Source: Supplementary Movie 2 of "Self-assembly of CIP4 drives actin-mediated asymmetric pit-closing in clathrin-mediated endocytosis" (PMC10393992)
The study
The authors scan the surface of living Cos7 cells (monkey kidney, fibroblast-like) with high-speed atomic force microscopy (HS-AFM), follow the shape of the plasma membrane at clathrin-coated pits, and test what F-BAR domain proteins and actin regulators do there.

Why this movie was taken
It is one of three example movies in the basic description of how the membrane changes shape at single pits. No drug, knockdown or expressed protein is stated for this movie. It is a single panel, a top view of the cell surface. There is no fluorescent marker: colour is height, from black (30 nm, low) through red and orange to near white (above 130 nm, high), as on the bar at right. The dark spot in the first frame is the pit. One image every 2 s; the printed clock runs from 0 to 84 s. The field is 1.0 × 1.0 µm. HS-AFM was done at 28 °C.

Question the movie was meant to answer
How do the opening of a pit and the height of the membrane around it change over time, and where around the pit do any changes occur?

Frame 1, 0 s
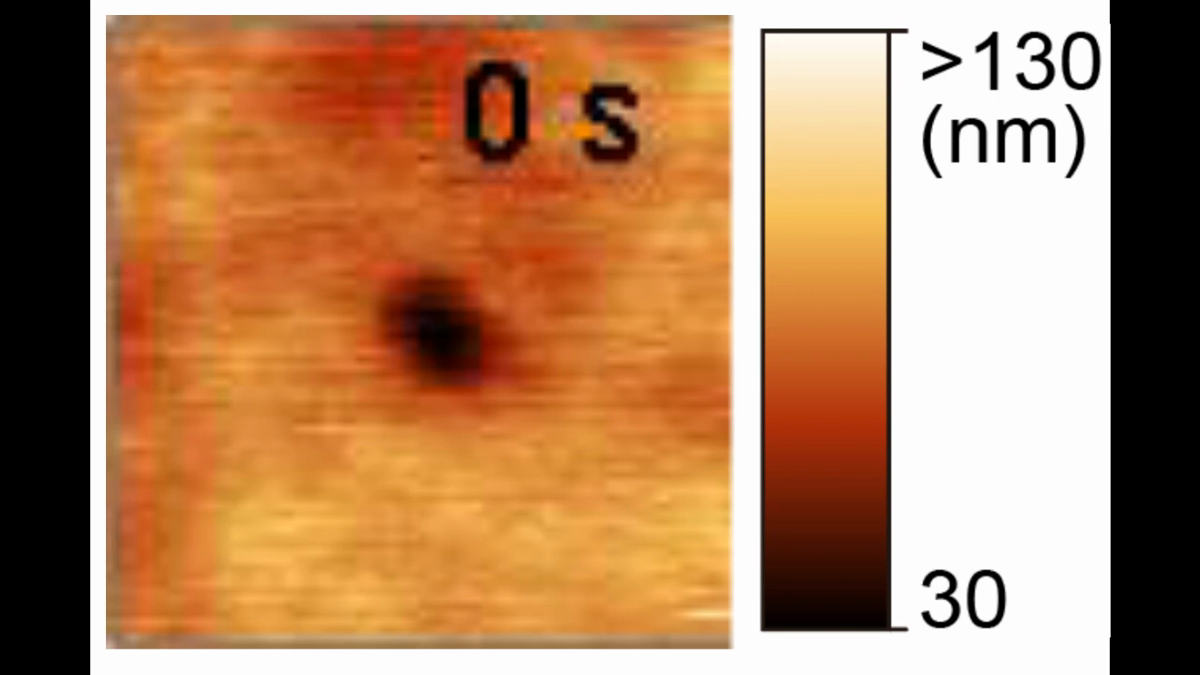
The plasma membrane of this Cos7 cell holds a single open clathrin-coated pit, caught while its mouth still connects to the outside. Beneath it, a clathrin and adaptor coat, invisible here because the tip feels only the outer surface, would be bending the membrane inward around cargo. From other work, F-BAR proteins such as FBP17 and CIP4 bind curved membrane and recruit N-WASP and Arp2/3, whose branched actin helps push and reshape the membrane, while dynamin cuts the neck to release the vesicle. The experiment asks what the outer membrane does as the pit closes: whether the opening simply narrows, or the surrounding membrane rises, and on which side.

The pit is already well invaginated, with a slightly oval mouth roughly 150 nm across and a centre at or below the 30 nm floor of the height scale, at least some 50 nm below its surroundings. Its true depth is unknown, since the scale saturates and a tip may not reach the bottom. The surrounding membrane undulates only gently and has no raised rim or bulge beside the pit; one flank slopes down a little more gradually. The pit therefore appears open, with no visible closing movement yet; its age cannot be told from one frame.

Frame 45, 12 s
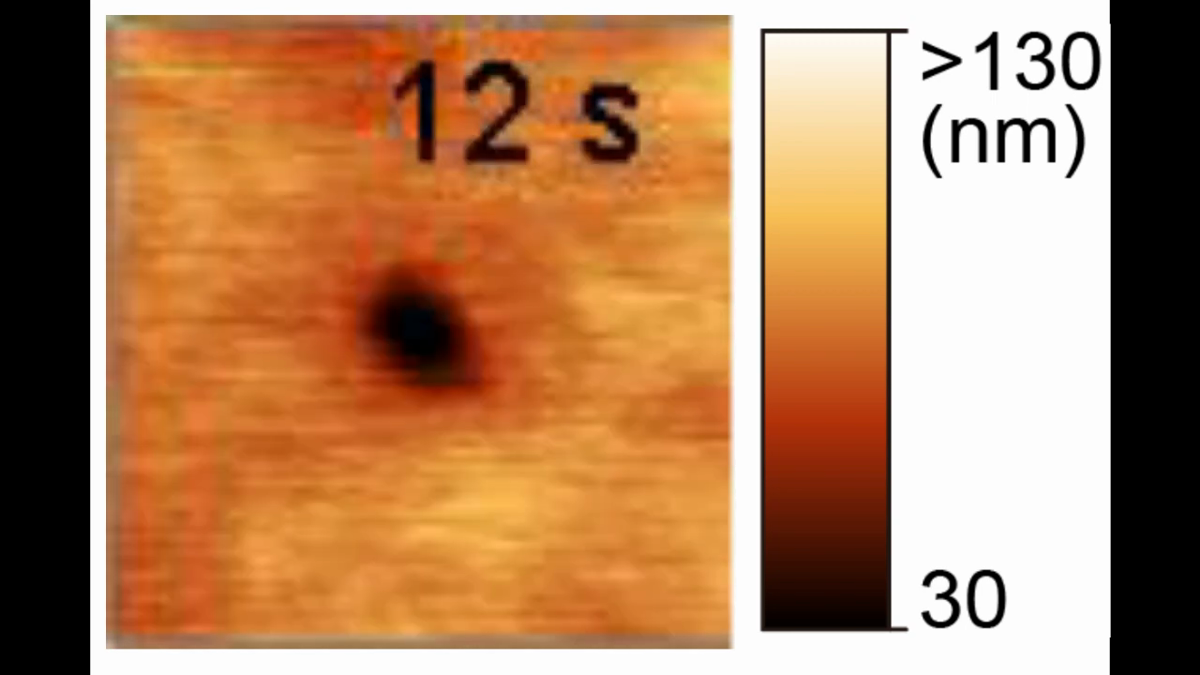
The pit stays open for these 12 s, with no sign that the cell has begun to close it. Its oval mouth keeps the same orientation and is, if anything, a little wider, with a broader area at the 30 nm floor. The size wavers between scans, however, so this is at most a hint of growth or deepening. The open, stable mouth fits a coat still holding or enlarging its curved patch, probably before dynamin has constricted a neck, although the coat and neck cannot be seen here.

The membrane away from the pit does shift slightly: a shallow low region off one side of the pit, most evident at 2–4 s, becomes less marked by about 8–10 s. This change is broad and modest, more like general undulation of the membrane and cortex, or a change in scan levelling, than a local actin-driven push. No bulge has risen at the rim, so neither side yet stands out as a site of membrane rise.

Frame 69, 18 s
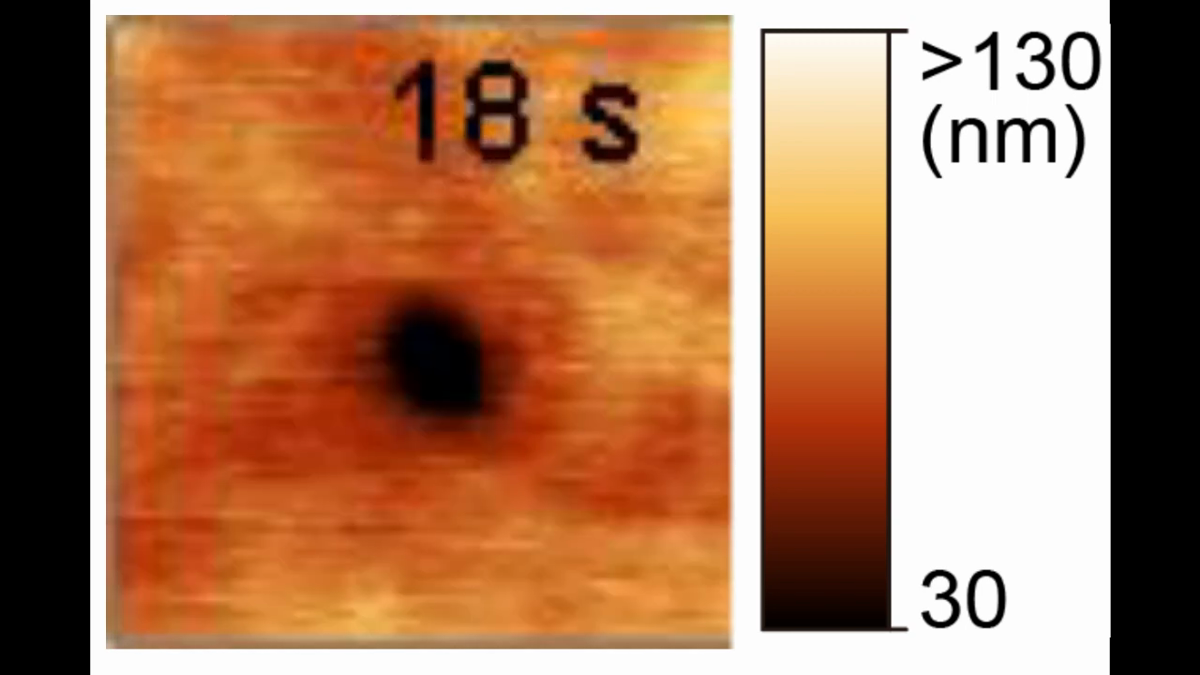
The pit is still open and has not begun to close. Its mouth changes little through 16 s, then at 18 s the area at the height floor is clearly larger, while the membrane in a broad zone around it drops by perhaps 10 nm, and by a little more close to one side of the rim. Measured against its own surroundings, the mouth stays about 190 nm wide at its outer edge, so the coated patch has probably not grown: the neighbourhood sinks, and more of the pit's sloping wall falls below the 30 nm floor.

Membrane being drawn in as the coat bends further could produce this, but so could a slackening of the underlying cortex or a change in scan levelling, and a single scan cannot decide. The lowering extends well beyond the pit and reaches both flanks, which fits a regional shift better than one confined to the coat.

A patch about 350 nm to one side, some 18 nm higher than the typical membrane at 14-16 s, sinks with everything else at 18 s and keeps nearly the same height above its surroundings. It is therefore a lasting feature of the cortex, but it does not reach the rim and is not yet evidence of an actin-driven bulge.

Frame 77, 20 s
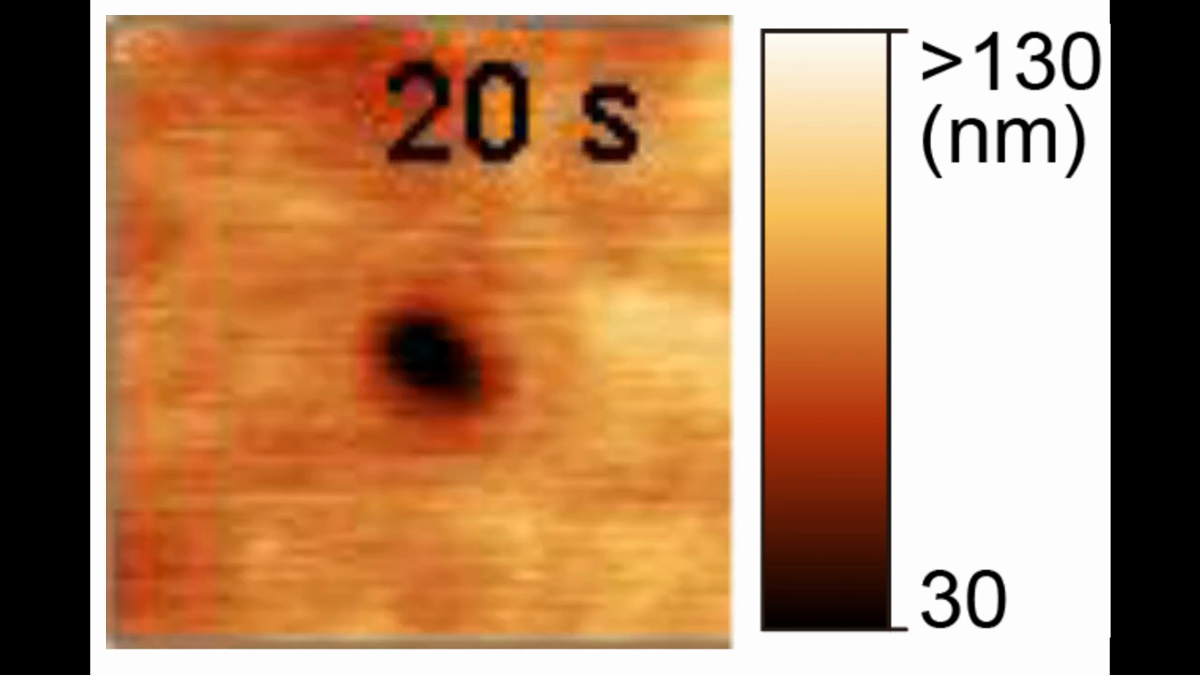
The pit is still open, and the drop around it at 18 s has reversed within one scan: membrane on all sides rises by roughly 10 nm, somewhat more at the rim, and the area at the height floor shrinks again. Because the mouth and its whole neighbourhood recover together, the widening at 18 s was probably not growth of the coat or membrane drawn into it, which would be unlikely to undo itself in 2 s. A brief flexing of membrane and cortex, or a scan-levelling offset, fits better.

The narrowing is not quite even, but it is greatest on the same sides that widened most at 18 s, so it is mainly that change undone. The higher patch of membrane noted earlier, centred about 340 nm from the pit, now stands slightly further above its surroundings, by some 23 nm. Local actin assembly could lift membrane there, but the patch is low, diffuse and still separated from the rim. One scan cannot show that closure has begun; continued rise and spread toward the pit would strengthen the case.

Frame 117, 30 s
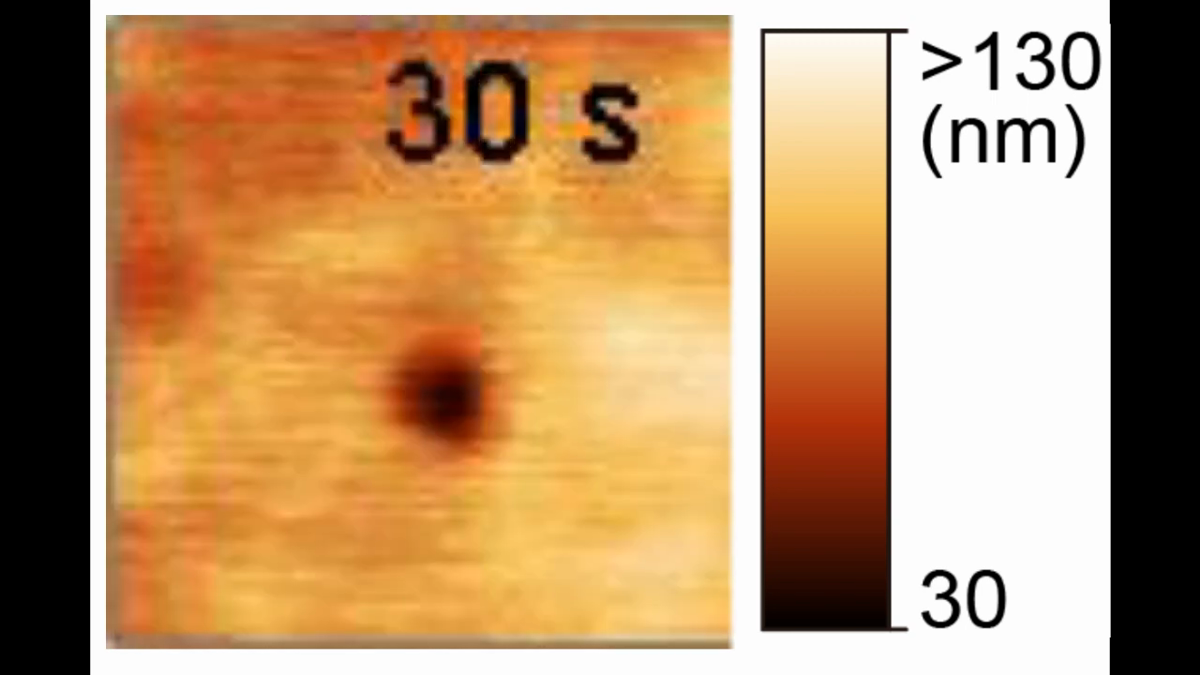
The pit stays open, and at the end of this interval it becomes narrower and shallower in one scan as membrane rises all round it. From 20 to 28 s the mouth grows rounder and keeps its width. By 30 s it has narrowed from about 165 to 140 nm, and its darkest point is slightly above the 30 nm floor. Either the neck is starting to tighten, so the tip reaches less deeply, or the pit and its surroundings have been lifted together.

The lift is broad: typical membrane rises by about 8 nm and the rim by roughly 8-22 nm, on every side. The patch noted at 20 s reaches about 115 nm, largely because it rises with the rest; it still stands only some 20 nm above its surroundings. Raised membrane now extends from it to the near rim, where the pit edge is steep, while the opposite wall slopes more gently. Branched actin recruited through F-BAR proteins and N-WASP could be lifting the cortex here, but no actin is visible, and a whole-field height shift explains much of the shallowing. One scan cannot show that closure has begun, and scission is not shown.

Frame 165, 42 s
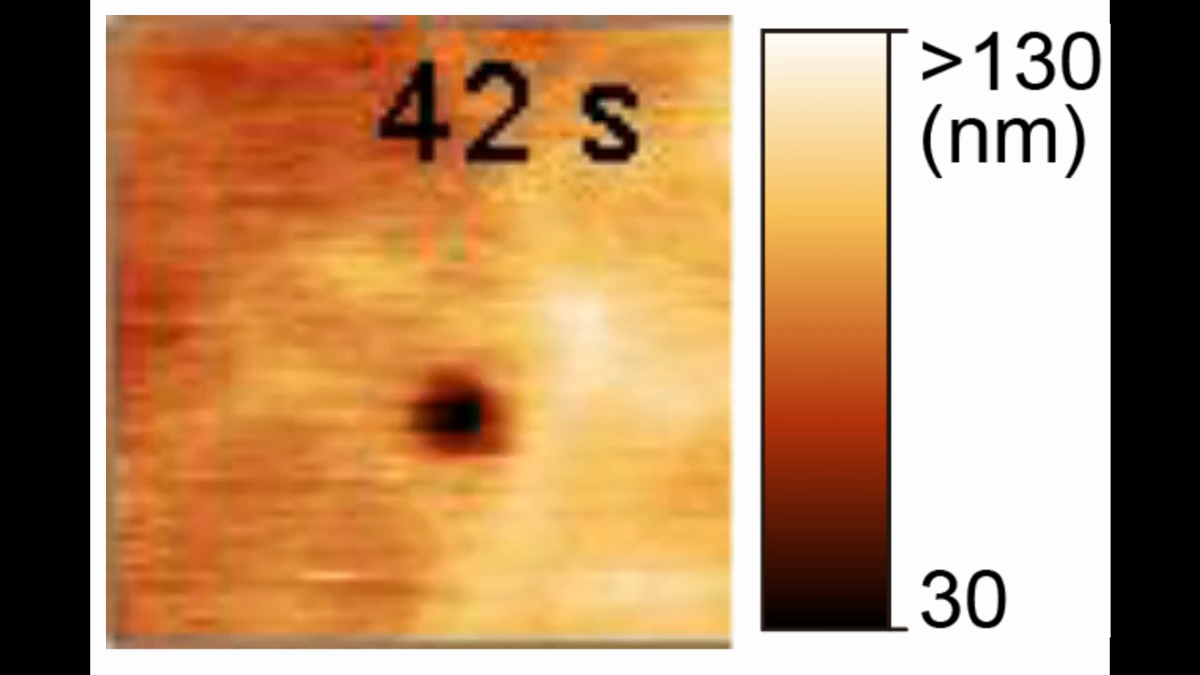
The pit is still open but its mouth is now narrowing steadily, and membrane on one flank is rising closer to it. The floor returns to the 30 nm limit by 32 s, so the shallowing at 30 s was brief. From about 36 s, however, the mouth shrinks in each successive scan, from about 145 to 120 nm across by 42 s. The same trend appears when width is measured relative to the surrounding membrane, so a height offset is not the cause. Gradual constriction of the rim by the coat, F-BAR proteins or cortical actin would fit, but none of these is visible.

The high membrane changes place as well as height. At 30 s the highest zone lies some 350-400 nm from the pit and runs to the edge of the field. Between 36 and 42 s membrane about 200 nm from the pit rises from roughly 5-15 to 18-24 nm above the typical surface, forming a compact peak about 250 nm away and near 120 nm high, with a lower ridge passing the same flank. The farther zone stays high, so the raised region extends toward the pit; a crest has not travelled to it. Branched actin assembling toward the pit is a plausible driver, although a cortical ruffle could look similar.

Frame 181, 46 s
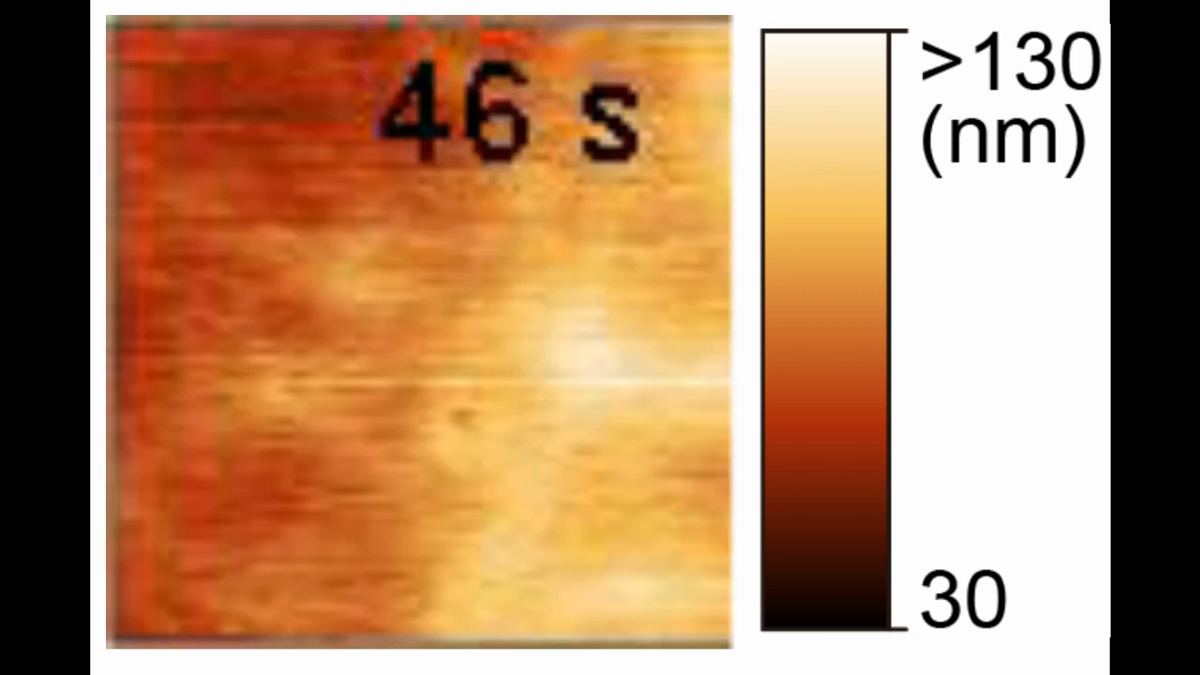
The mouth almost closes within about 4 s as the membrane around it lifts on all sides. By 44 s it has shrunk to roughly 100 nm and reads only some 35 nm deep. The pit floor has risen by at least 35 nm, far more than its surroundings, so this is not just a height shift. Between 42 and 44 s the membrane beside the rim rises by about 14-19 nm on every flank, the far one included, while the cell surface some 500 nm away on the low side rises only a few nanometres. On the flank identified earlier, the ridge reaches about 125 nm with its crest some 150-180 nm away. That side was already the higher one, so the pit sits on a slope, but the new lift is nearly even around the mouth.

By 46 s only a dimple about 30 nm wide and 12 nm deep remains, within 20 nm of the former mouth centre. Most of the surface has dropped by about 13 nm, and the low flank by more, yet the mouth does not widen again.

Branched actin around the whole rim, probably organised by F-BAR proteins and N-WASP, could lift the membrane while the neck constricts. Collapse of an abortive pit seems less likely, since the mouth narrows and does not flatten into a broad dish. Scission remains unproven: a narrow neck that excludes the tip would look the same.

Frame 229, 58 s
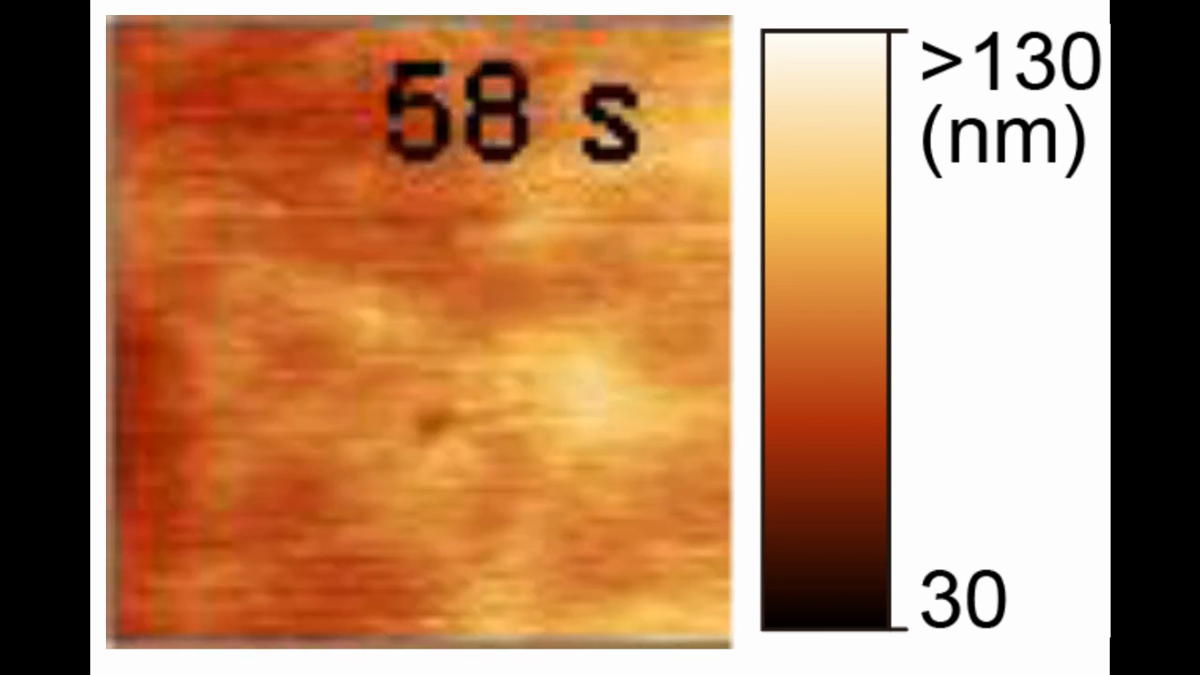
The pit comes closest to sealing at 50 s, when the raised flank is still high and only a trace of the dimple remains, then partly reopens. A small opening returns at 52 s and by 54-56 s is about 45 nm across and 25-30 nm deep, before becoming shallower at 58 s. The mouth never regains its former width or reaches the floor again. In other Cos7 cells, about a fifth of pits close in two steps, through a smaller aperture lasting from several seconds to 40 s, and dynamin depletion prolongs that step [PMC5953504].

Over 54-58 s the ridge beside the pit subsides to a compact peak roughly 260 nm away, while the low membrane on the far side stays near its level, so the slope across the pit becomes shallower. The dimple reappears some 40-50 nm farther from the ridge, as if retreating membrane uncovered part of the mouth. Allowing for the slow drift of the whole surface, it still lies within the mouth seen at 44 s. This favours a residual neck, which would mean scission was incomplete. A remnant dent left after scission, or a new small pit at the same place, is also possible: complete reopening near the closed site is known in these cells [PMC5953504].

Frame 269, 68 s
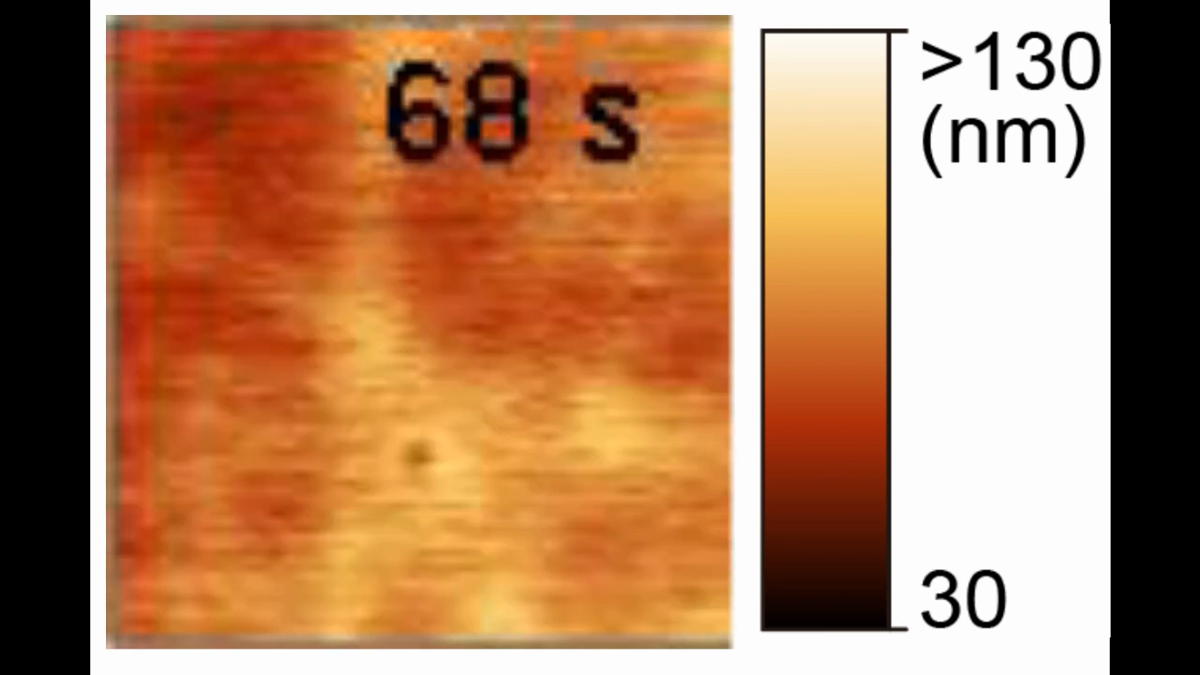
The pit neither reopens to its former width nor seals completely, and by 62 s its small opening sits inside an even collar of raised membrane. The opening is about 40-55 nm across and reads 15-20 nm deep, though the tip may not reach its bottom. At 62 s membrane within about 70 nm of it stands some 10 nm above the membrane farther out, on every side. The opening nearly vanishes at 66 s, when its surroundings are highest, and is clear again at 68 s as that membrane sinks. This is probably membrane fluctuation, not scission. Because the opening has lasted since 52 s without clearly growing, and drifts along with the surrounding surface, a constricted residual neck seems somewhat more likely than a relaxing dent. A small new pit remains possible.

The ridge that accompanied the first narrowing keeps fading: its peak drops to about 105 nm. A modest patch about 200 nm away on another flank, visible earlier, stands out more clearly from 60 s and joins the collar by 64-66 s, while membrane between the two arms sinks by 68 s. The even collar fits cortical actin acting all round a neck, but general cortical remodelling could look the same, and it does not yet produce lasting closure.

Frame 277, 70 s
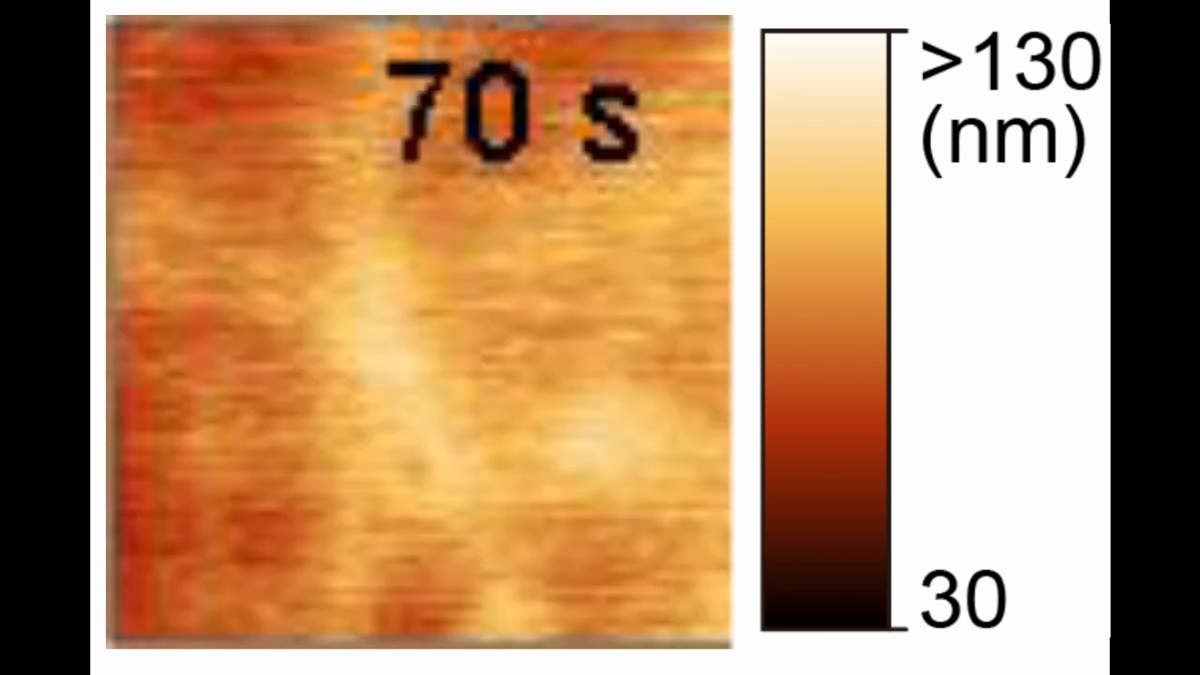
The residual opening almost disappears within this 2 s interval as the membrane around it rises again. Where a dimple nearly 20 nm deep lay at 68 s, only a shallow dip of some 9 nm remains, at the same place on the surface. The newer arm of the ridge rises by about 15 nm to roughly 110 nm, and its crest runs down past the opening. The peak on the original flank recovers to a similar height, and the sunken membrane between the two arms fills in. Membrane beyond the opening, away from the arms, holds its level or sinks by several nanometres, so a uniform height offset cannot explain the pattern.

A renewed push by cortical actin could be covering or squeezing a narrow neck, although no actin is visible here. Loss of the last dent after scission would look similar. The opening also shrank to a trace at 66 s under raised membrane and then returned, so this counts as sealing only if it stays shut once the ridge falls.

